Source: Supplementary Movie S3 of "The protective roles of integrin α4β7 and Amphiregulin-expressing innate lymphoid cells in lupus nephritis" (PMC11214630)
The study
The authors study group 2 innate lymphoid cells (ILC2s) of the mouse kidney, in health and in lupus nephritis models, and ask how adhesion molecules such as integrin α4β7 relate to where these cells stay and what they do.

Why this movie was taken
It is one of four live recordings of ILC2s sorted from kidneys of mice injected with IL-33, placed on plates coated with one of four proteins (MAdCAM-1, VCAM-1, E-cadherin or fibronectin) and blocked with BSA. The caption does not say which protein this file shows; the order in the text suggests fibronectin, the order in the methods E-cadherin, so this is unsure. Single panel, grey transmitted-light image, no fluorescent marker. 60x magnification, 37 °C, 5% CO2, one image every 30 s. The printed clock runs from 00:00 to 00:21, which fits hours:minutes (about 21 min); frames appear to be duplicated. No scale bar.

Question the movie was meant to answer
How do kidney ILC2s behave on this coated surface: do they attach, change shape or change position over time, and how much?

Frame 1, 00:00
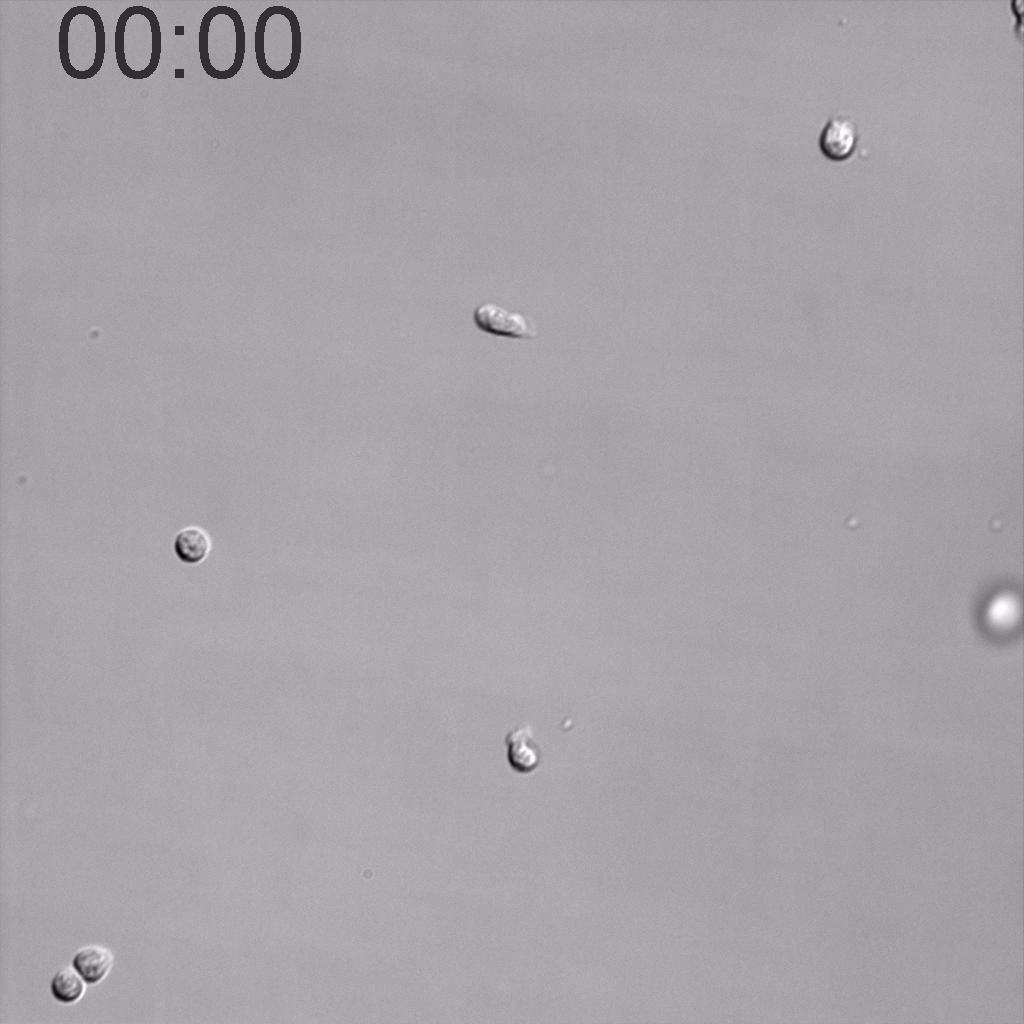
Group 2 innate lymphoid cells are small tissue-resident lymphocytes without rearranged antigen receptors. They respond to alarmins such as IL-33, which was used here to expand and activate them in the kidney, and typically secrete IL-5 and IL-13. Whether they stay in a tissue depends partly on adhesion: integrin α4β7 can bind MAdCAM-1, VCAM-1 and fibronectin, whereas E-cadherin is a ligand for αEβ7 and for KLRG1, a receptor many ILC2s carry. In lymphocytes generally, bound integrins couple to cortical actin, so a cell can anchor, spread or, with myosin contracting its rear, crawl. The BSA block limits nonspecific sticking, so the movie tests what one coated protein, not identified with certainty, supports.

The sparse cells start out in mixed states. One is almost perfectly round, as expected of a lymphocyte whose cortical tension is not opposed by spreading. Another is elongated and tapers to a thin point, so it is already polarized, probably with a broad front and a trailing uropod. A third bears a lobe on one side, either a protrusion or a bleb. Two cells touch, by chance, adhesion or recent division. A strongly defocused body probably lies above the surface. Shape alone cannot yet show attachment or migration.

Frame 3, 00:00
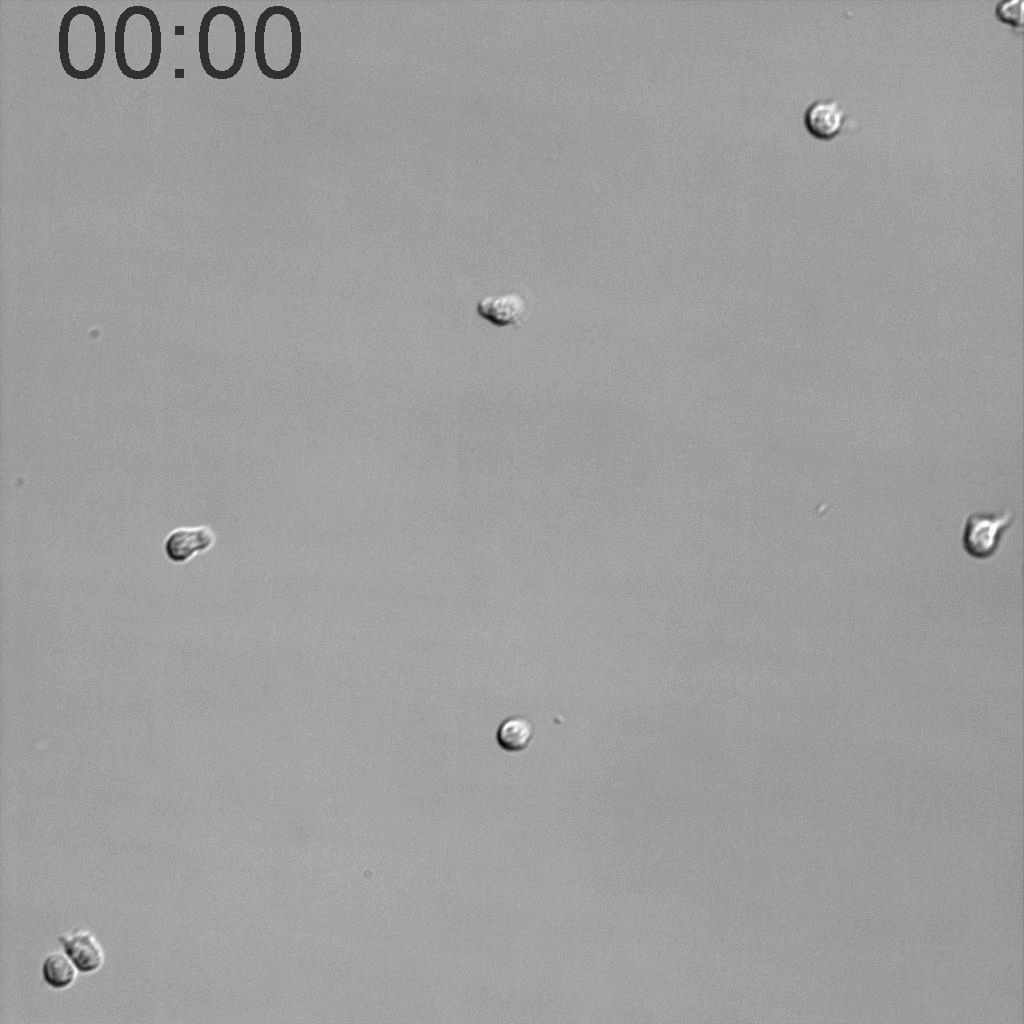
The ILC2s are remodelling their cortex quickly, within roughly 30 s, but this is not yet clear crawling. The round cell has pushed out a broad lobe and become pear-shaped while its centre barely moved, whereas the lobed cell has pulled its lobe back in and rounded up. Such opposite changes fit actin-driven protrusion or pressure-driven blebbing, balanced by myosin contraction. The tapered cell has lost its thin tip and shortened, now broad and ragged where it had tapered, which weakens my earlier reading of that end as a trailing uropod. One cell of the touching pair has put out short, spiky projections; the two remain together.

Several cells, the pair included, shifted up to about half a cell diameter in a similar direction, as did some free particles, so fluid drift of weakly held cells probably contributes. The defocused body is gone, and a sharp, tailed cell now lies nearby, probably the same cell having settled, though the gap leaves its identity uncertain.

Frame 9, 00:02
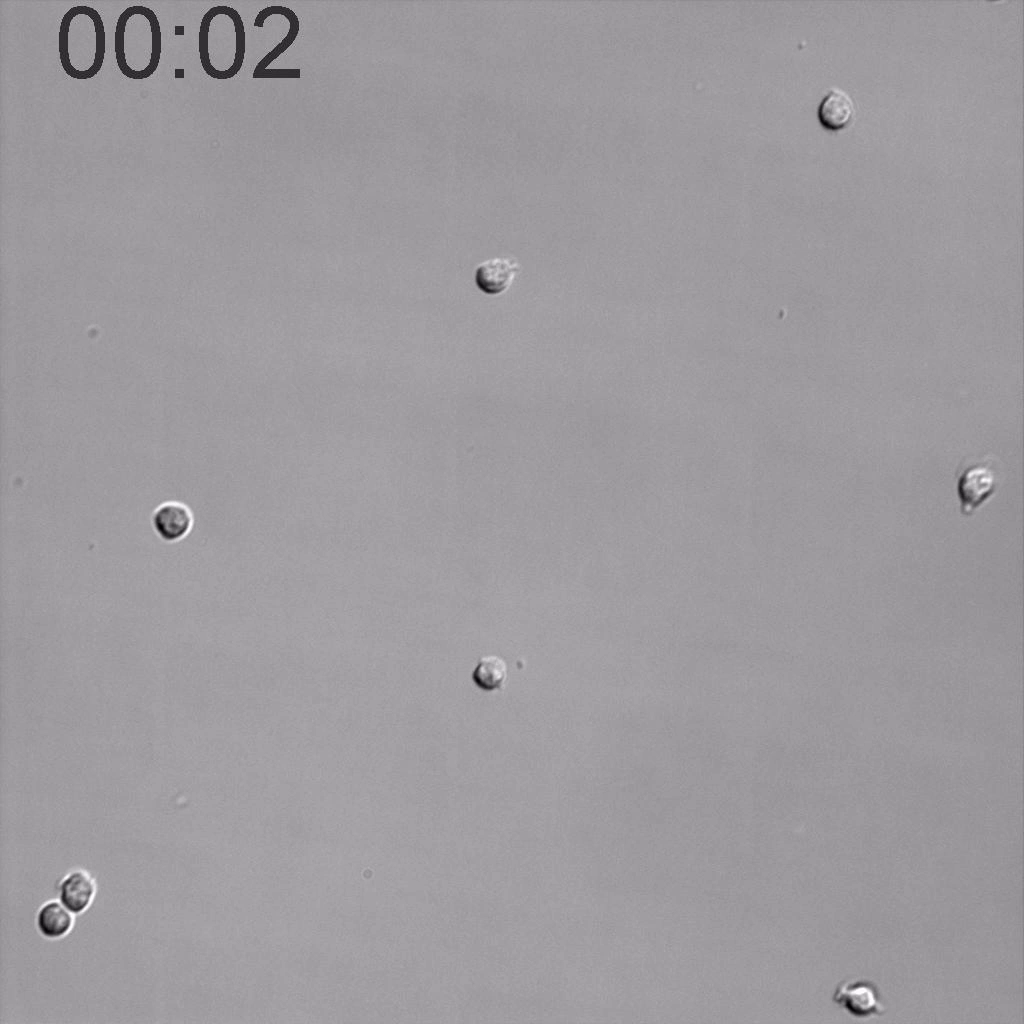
The ILC2s keep extending and retracting protrusions, but this activity does not yet drive crawling. The pear-shaped cell narrowed its lobe into a thin tail, then withdrew it and became almost spherical within about two minutes, which fits myosin-driven cortical tension overcoming a protrusion that was not stably anchored. The tailed cell lost its projection and formed another on nearly the opposite side, so its polarity is short-lived. The ragged cell briefly drew out into a taper before rounding up again.

Nearly all the cells shifted the same general way, from a fraction of a diameter to nearly two, including rounded cells and the pair; loose particles went that way too, one probably much farther. This strengthens the case for passive drift. Their unequal shifts argue against stage movement alone and probably reflect different degrees of attachment or height above the surface. The pair still touch, but across a narrower contact. Another spiky cell has entered, carried or crawling.

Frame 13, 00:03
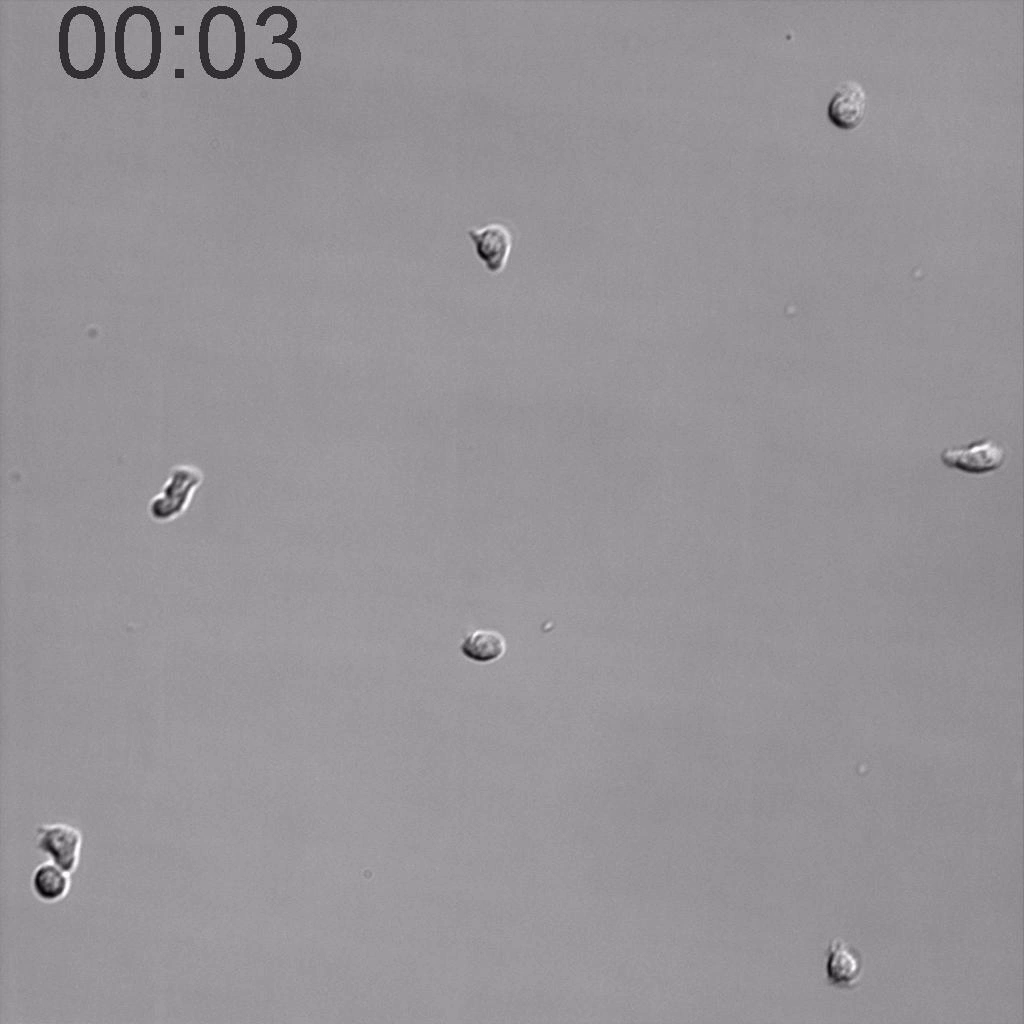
The ILC2s have moved from mostly rounded to more polarized shapes in about a minute, yet much of their displacement still looks passive. The near-spherical cell suddenly stretched late in the interval into two lobes joined by a waist. Division is unlikely at that speed; more probably a protrusion pushed out while actomyosin contracted around the cell's middle.

In the touching pair, one cell grew a ruffled, irregular edge on the side away from its partner and narrowed to a neck where they touch, so their contact withstands deformation. The partner stayed round as both travelled about a cell diameter. The active cell may be tugging it along, since they moved farther than most others.

Most other cells shifted just under one diameter in the shared drift direction, while a loose particle apparently travelled several diameters that way, consistent with flow. One rounded cell barely followed, suggesting firmer attachment or opposing crawling.

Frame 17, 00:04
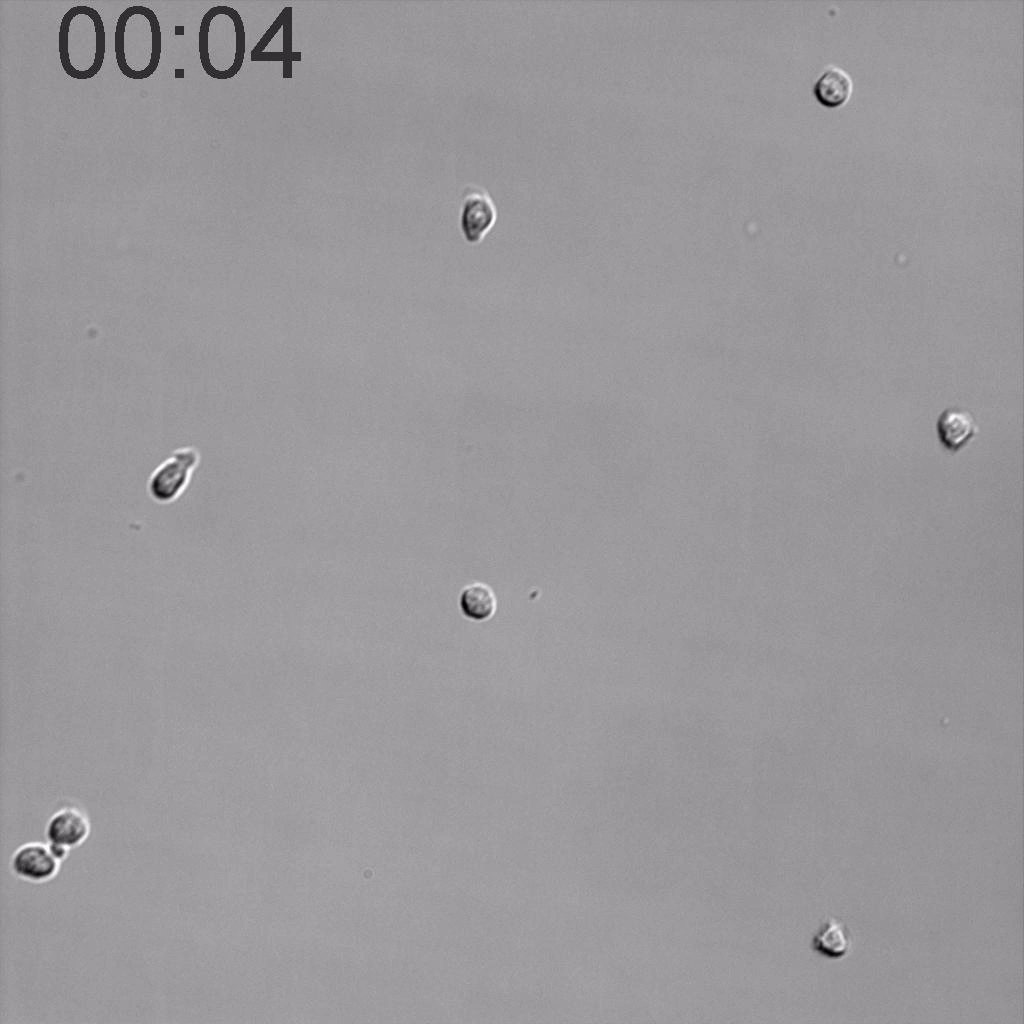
The ILC2s keep swapping protrusions for rounding, and none yet holds a stable front. The cell with two lobes briefly became a compact oval with a small nub at one end, then bulged again at the opposite end. It did not divide, which supports protrusion balanced by contraction.

In the pair, the ruffled cell broke into lobes and then rounded up, while its round partner became oval. Their centres moved apart, leaving a small knob between them, probably a remnant of the active cell's protrusion. Their different directions weaken my suggestion that the active cell was towing its partner.

The shared shift continues. The central cell moved farthest, more than a diameter, yet ended round with no visible front. Rounding may therefore have loosened its attachment and let it drift, although crawling between images cannot be excluded. The cell nearest it along the drift direction trails a tapered end behind a faint, broad front, a possible crawling polarity if it lasts.

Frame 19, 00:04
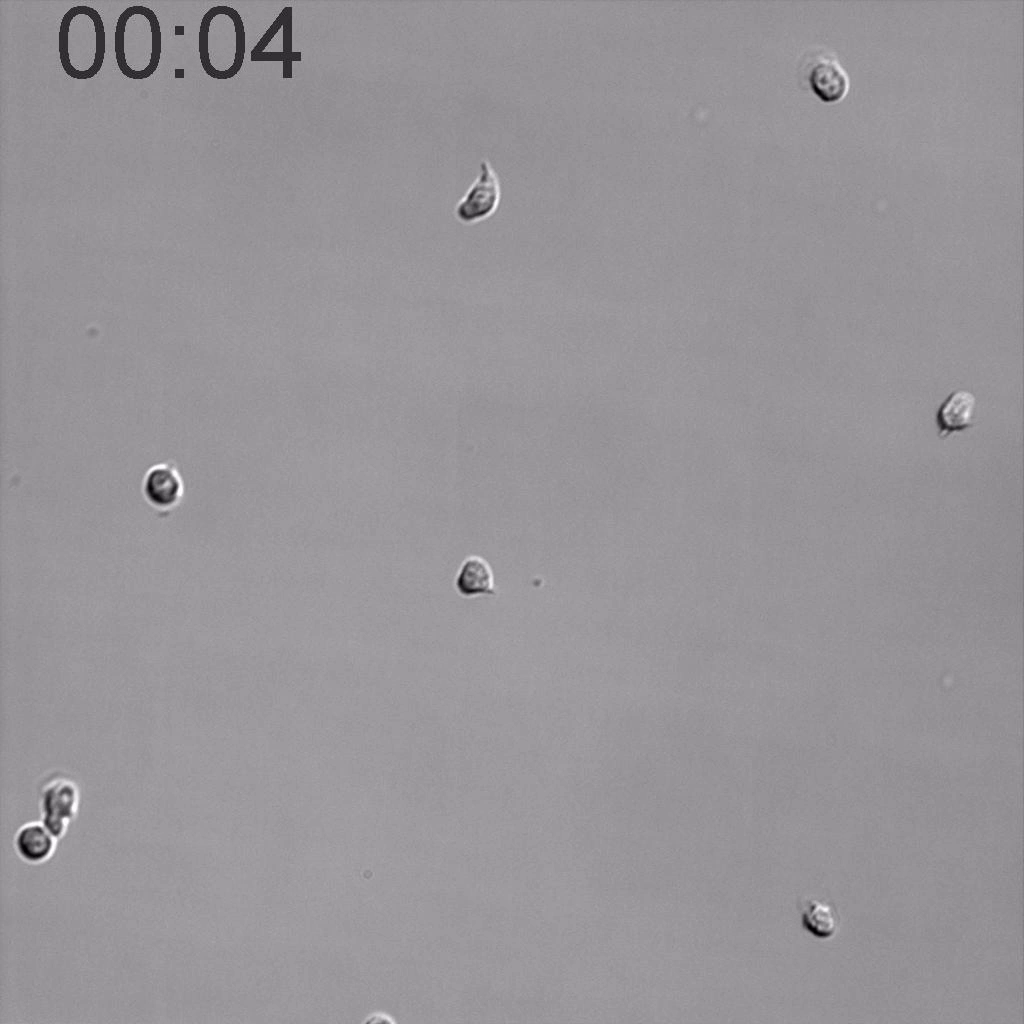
Several ILC2s now have a front and a rear aligned with their displacement, the first hint that some crawling may be added to the drift. In about 30 s, the central cell changed from round to dome-shaped, with a flattened rear and a short trailing spike, probably a retraction fibre or adhesive tether. It advanced over half a diameter, so rounding alone no longer explains its movement. The upper right cell and the upper partner of the pair show faint, thin veils on their leading sides, probably actin-rich lamellae.

Flow could also orient such shapes: loose particles still shift the same general way, most of them farther than the cells. The possible crawler I noted earlier did not keep its broad front, which narrowed to a thin point.

The formerly two-lobed cell withdrew its lobe, rounded up and moved slightly against the drift. In the pair, the upper cell stretched toward its partner, now round, and contact persists, so the knob was probably its own protrusion.

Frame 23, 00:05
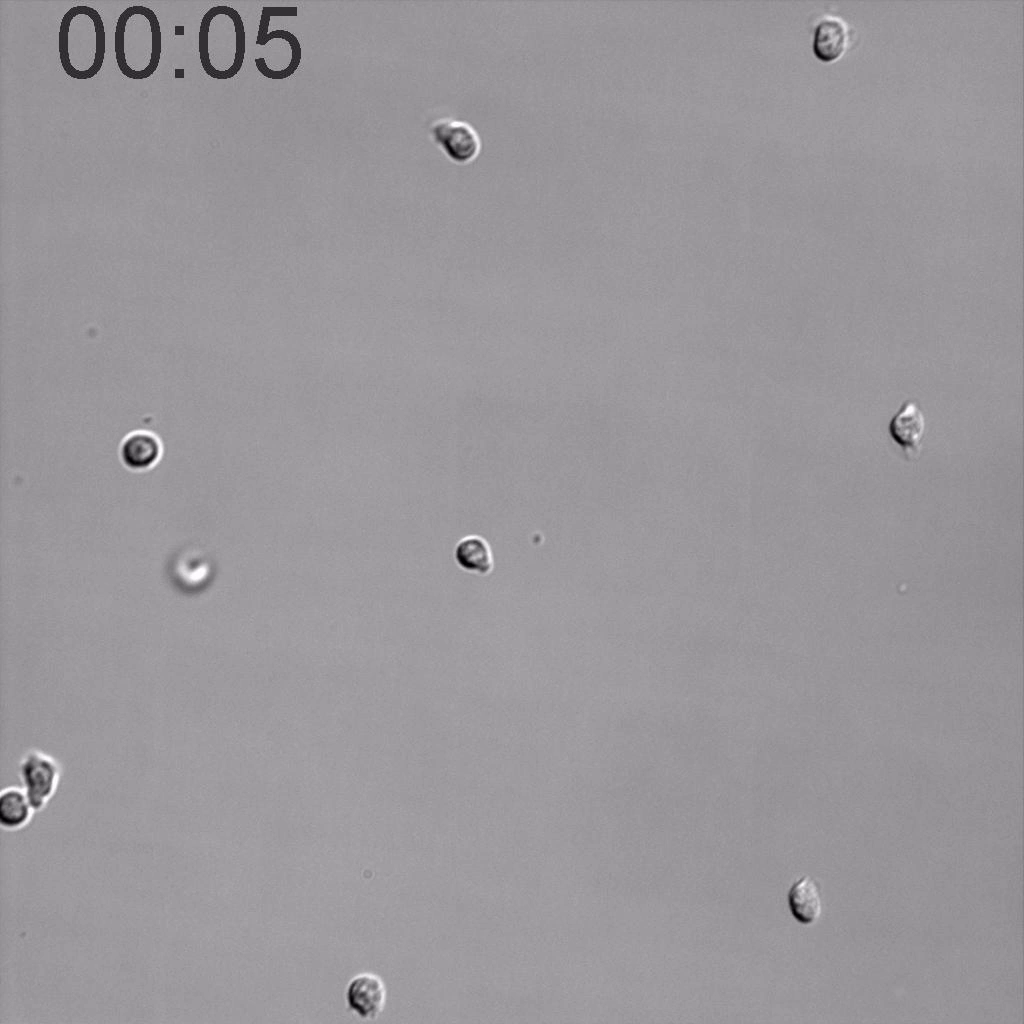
The ILC2s are still reshaping within 30 s, and one now breaks from the shared drift. The cell nearest the right side moved more than a diameter sideways, finally turning slightly against the drift, while a loose particle nearby apparently kept to it. Active crawling is probable, but its two pointed ends lie across its path, so no clear front proves it.

A defocused body, probably a suspended cell, crossed about five diameters in 30 s in the drift direction while coming nearer to focus. This is the clearest evidence yet of flow. Cells at the surface moved at most about 1.5 diameters over the minute, slowed by weak adhesion, slower fluid near the plate, or both.

The polarity I noted at 00:04 proved mostly transient. The central cell's dome became an oval, then rounded with a blunt rear lobe, and it advanced less than an adjacent particle, so its crawling looks doubtful. The left cell pushed out a rear lobe and withdrew it. In the pair, the upper cell rounded, then stretched again without breaking contact.

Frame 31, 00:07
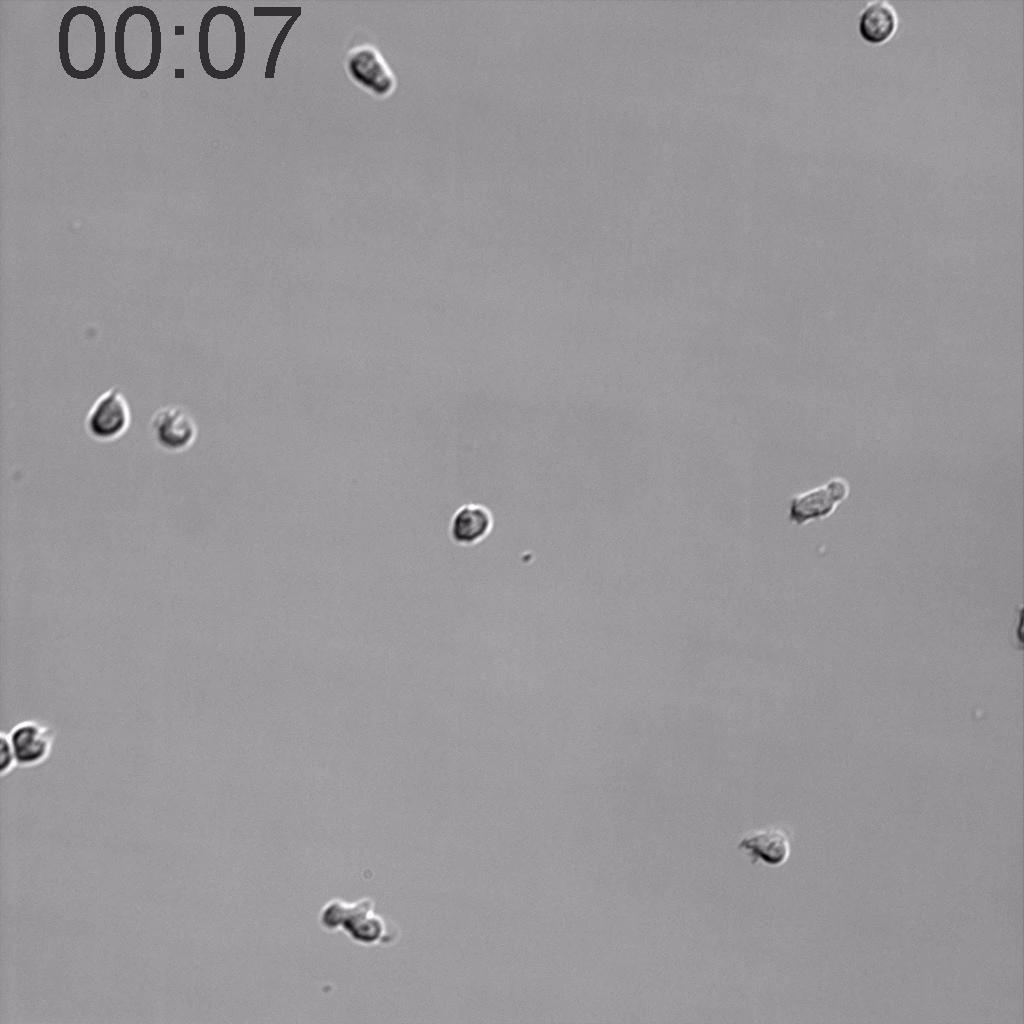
One ILC2 now shows the best evidence of active crawling so far, while a suspended cell has landed. The cell nearest the right side moved almost three diameters in two minutes, in a steady path sideways and against the shared drift. It has stretched along that path, with a ragged front and a rounded knob on a narrow neck behind, probably a uropod squeezed by myosin. Its earlier lack of a clear front now looks like a passing stage.

The cell farthest downstream of the central one also went nearly three diameters, over two of them sideways. It now has a faint veil ahead and a necked lobe behind, so crawling probably adds to carriage there.

The defocused body was indeed a cell: it came into focus, moved over two diameters in 30 s, then slowed to a fraction of one per image. Slower fluid near the plate or early adhesion could brake it; it stays round, so firm spreading is not shown.

Elsewhere polarity remains brief. The left cell went from round to teardrop and swung its point around. The lowest cell is now lobed and constricted. The central cell moved under one diameter, and the particle beside it wandered partly backward, so flow there is weak or unsteady. The pair still touch as the partner leaves view.

